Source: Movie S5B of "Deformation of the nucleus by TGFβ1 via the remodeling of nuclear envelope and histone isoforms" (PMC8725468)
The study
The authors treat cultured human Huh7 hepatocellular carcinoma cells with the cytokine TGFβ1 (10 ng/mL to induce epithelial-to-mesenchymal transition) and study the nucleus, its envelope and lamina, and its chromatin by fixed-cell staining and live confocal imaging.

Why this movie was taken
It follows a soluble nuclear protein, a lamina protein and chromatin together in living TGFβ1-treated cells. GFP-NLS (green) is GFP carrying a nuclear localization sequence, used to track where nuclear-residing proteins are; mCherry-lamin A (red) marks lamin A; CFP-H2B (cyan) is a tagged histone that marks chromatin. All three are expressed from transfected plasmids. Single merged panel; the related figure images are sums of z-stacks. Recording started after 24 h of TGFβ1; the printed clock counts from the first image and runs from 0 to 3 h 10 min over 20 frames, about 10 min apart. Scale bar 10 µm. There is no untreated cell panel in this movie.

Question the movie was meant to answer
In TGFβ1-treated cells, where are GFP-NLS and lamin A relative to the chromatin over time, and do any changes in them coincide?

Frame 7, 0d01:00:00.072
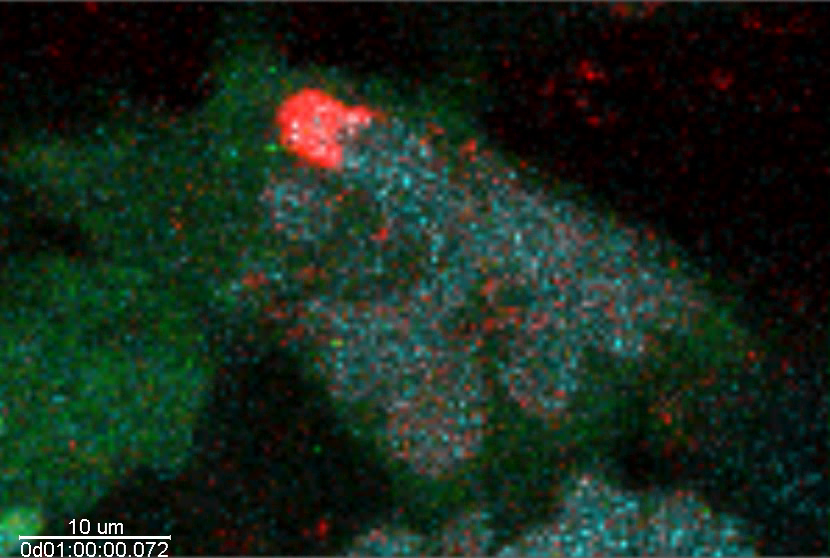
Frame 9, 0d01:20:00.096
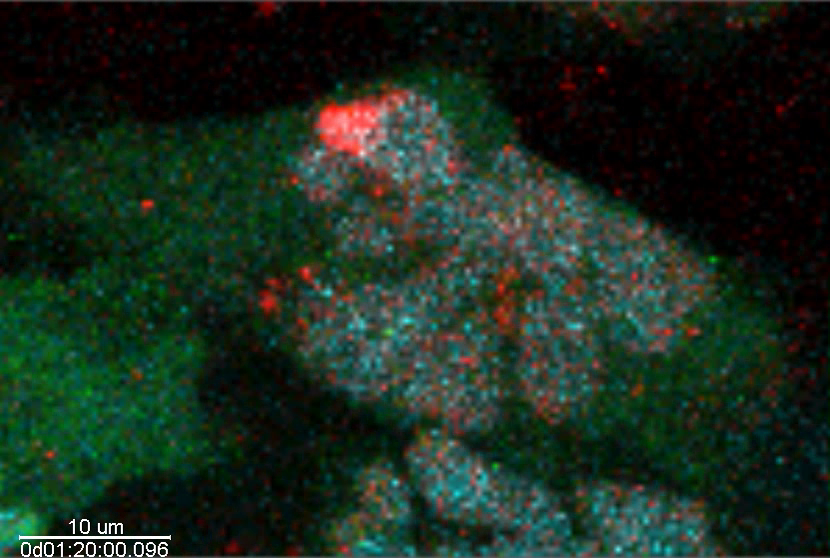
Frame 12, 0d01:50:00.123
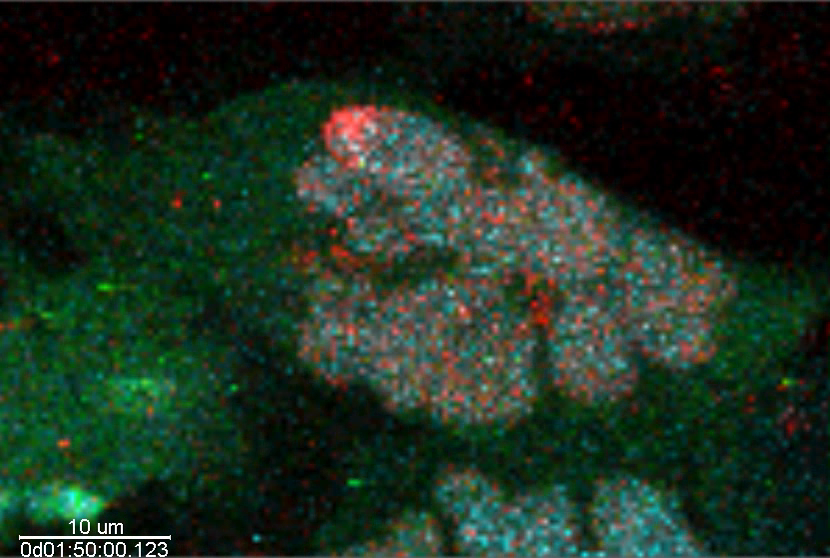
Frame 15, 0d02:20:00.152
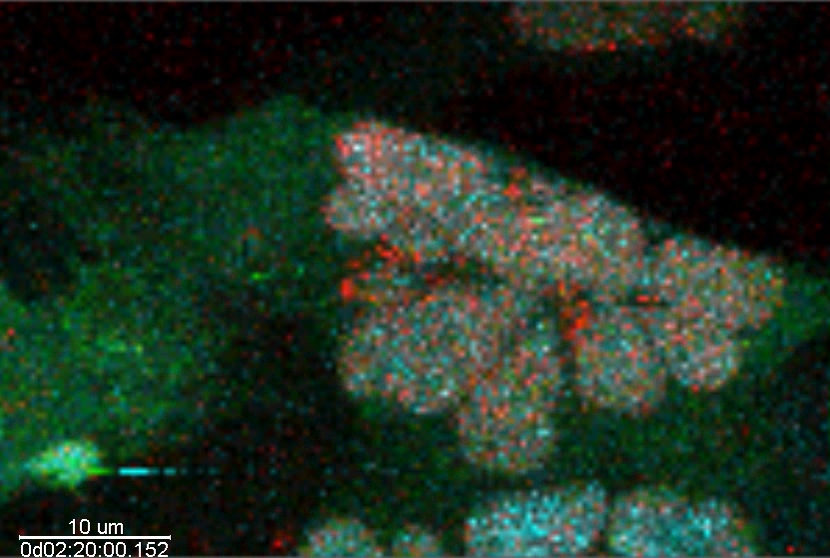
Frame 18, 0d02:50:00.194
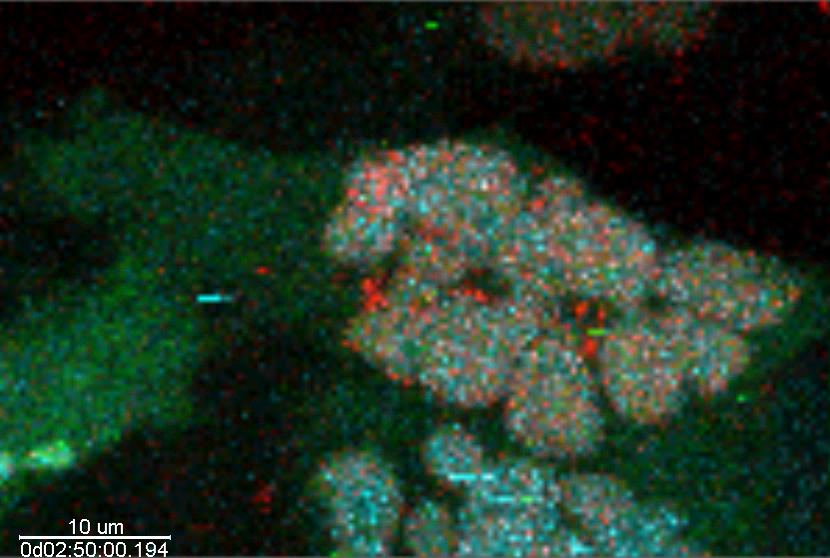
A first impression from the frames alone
Covering the hernia with lamin A does not restore retention; GFP-NLS recovery follows later and tracks hernia retraction and shape recovery. Lamin A covers the knob by 50 min, yet GFP-NLS stays almost even between nucleus and cytoplasm until about 80 min. It re-concentrates only from about 90-110 min, as the scar shrinks and the lobes round up, and is still well below the starting ratio at 190 min. This separates lamin scarring from functional barrier recovery. Either membrane sealing is late or sealed-nucleus import is slow; a disturbed Ran gradient or altered pores after rupture could delay import.

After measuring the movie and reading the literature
Lamin patch fills first, nuclear protein returns slowly
In the one burst nucleus filmed, a lamin A patch reached full size within about 20-30 minutes while the leaked nuclear protein was still spread almost evenly; the protein then began to return somewhere between about 50 and 80 minutes on the clock, as the patch stopped growing and shrank, and only about half the loss was regained by the end.

This is one cell. The test that would decide the mechanism, a membrane-sealing or import reporter, does not exist in these movies, and no second rupture carries both GFP-NLS and lamin A.

The nucleus bursts between 20 and 30 min. GFP-NLS, about three times more concentrated in the nucleus than the cytoplasm, falls to 1.33 and then about 1.2, and lamin A appears on the herniated knob. The first reader proposed that lamin A covers the knob by 50 min, but retention returns much later, with hernia retraction and lobe rounding.

The supplied movie adds cyan to green, so I used S5A, the same cell without cyan. The patch has its full area, 21 um2, at 50-60 min, when the left-cytoplasm ratio is still 1.13-1.19; it is 1.30, 1.46 and 1.49 at 70, 80 and 90 min and 2.12 at 190 min. The first half of the claim therefore holds in 1 of 1 cell, over one to three frames.

The timing of the return is less certain than a single measurement suggests. References on the left put the onset at 48-62 min, pooled cytoplasm at 68, nuclear GFP over H2B at 70, and the right-lower pocket at 80 (66-108); normalising to an unruptured neighbour gives no onset. A start at 90-110 min is favoured by none, but a short delay after the patch is complete is not excluded. The GFP-H2B slope within the nucleus also stays low until about 110 min, although it depends on thickness.

The knob shortens to its starting length by 80 min, but extends again at 120-130 min while retention improves; lobe rounding could not be ranked. A neighbour brightens about 1.6-fold, so intensity-only curves overstate recovery. One LMNA-knockout cell falls similarly and never recovers.

The paper plots this very cell. Fig 3G has GFP lowest at 40 min, rising from 50 and steeply from 70-80 as the cluster falls, and the text says GFP-NLS returned as lamin A re-integrated. Only the coexistence of a full patch with lost retention goes unremarked in what I read.

The nearest opened paper, Robijns 2016, reports slow recoveries from repair plus re-import or leak. In patient fibroblasts, absent lamin A/C recruitment does not delay recovery, and in mouse fibroblasts lamin A often arrives after re-entry. Scar and barrier were thus already separable. S3 is a weak parallel, since lamin A reports on itself.

Seen: full patch, near-floor retention, slow incomplete return. Untested: sealing, import, Ran, pores, and any causal role of retraction.

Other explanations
1. Coverage at 50 min, but a functional barrier only from about 80 min or later, with hernia retraction (first reader). For: right pocket onset 80 (66-108), GFP/H2B onset 70 (60-80), pooled range reaches 84; scar shrinks and knob shortens over 70-80 min. Against: left-side measures and nuclear GFP alone start earlier; authors' curve rises from 50 min; the knob re-extends at 120-130 min without loss of retention. Probability 0.2.
2. Sealing by 50 min or earlier with import transiently disabled (Ran, pores). For: slow return throughout. Against: nothing here reports sealing, Ran or pores. Untested; 0.12.
3. Brightness, focus or CFP bleed-through creates the rise. For: neighbour brightens about 1.6-fold; neighbour-normalised nuclear GFP gains only about 10-18%. Against: ratio within the cell nearly doubles in both cytoplasm ROIs, lobes reappear in green, assumed bleed corrections keep onset near 60. As sole cause 0.05; it does inflate intensity-only curves, and may explain why Fig 3G ends above its start.
4. Repeated small re-ruptures. For: described elsewhere. Against: no clear second drop at 10-min sampling. 0.03.

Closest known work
Nearest: PMC4962089 (Robijns 2016, opened by passages). Same: NLS recovery can be slow (half-times 13 +/- 6 and 67 +/- 43 min), explained as repair plus re-import, or leak; nuclear contraction after severe ruptures. Differs: lamin A/C-deficient MEFs, so no lamin A scar to time.
PMC9458464 (opened): loss of lamin A/C recruitment does not delay GFP-NLS recovery but raises re-rupture; scarring and recovery already separated. Differs: patient fibroblasts.
PMC11645434 (opened): lamin A present at ruptures in ~4, 55, 77, 86% of nuclei over 0-130 min, while NLS re-entry is ~50% by ~4 min; opposite order.
PMC9617480 (opened): lamin C fast, lamin A slow.
PMC8725468 (source): same cell and both curves.
PMC8909658, PMC11445188, PMC13366362 opened; no scar-versus-recovery timing in passages read. PMC4833568 unavailable.
Left as new: only the one-cell detail that a full-area lamin A patch coexists with near-floor retention at 50-60 min in TGFbeta1-treated Huh7.

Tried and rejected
G minus B in S5B: oversubtracts. A precise onset of 58 min (46-60): dropped after a check showed that the choice of cytoplasm moves it from 48 to 80 min. Neighbour-normalised GFP: noisy, mask poor at 80 min, gives no onset and only a small gain; counted against a strong recovery. GFP-versus-H2B slope within the nucleus, low (0.10-0.18) from 30 to 110 min and 0.4-0.5 late: would favour a late return, but depends on thickness, H2B noise and mask; reported, not used. Perimeter, circularity and hull contrast: mask noise. Scar after about 120 min: general nuclear brightening. Scar intensity: clipped. S3 cap in the second rupture: threshold lost it.

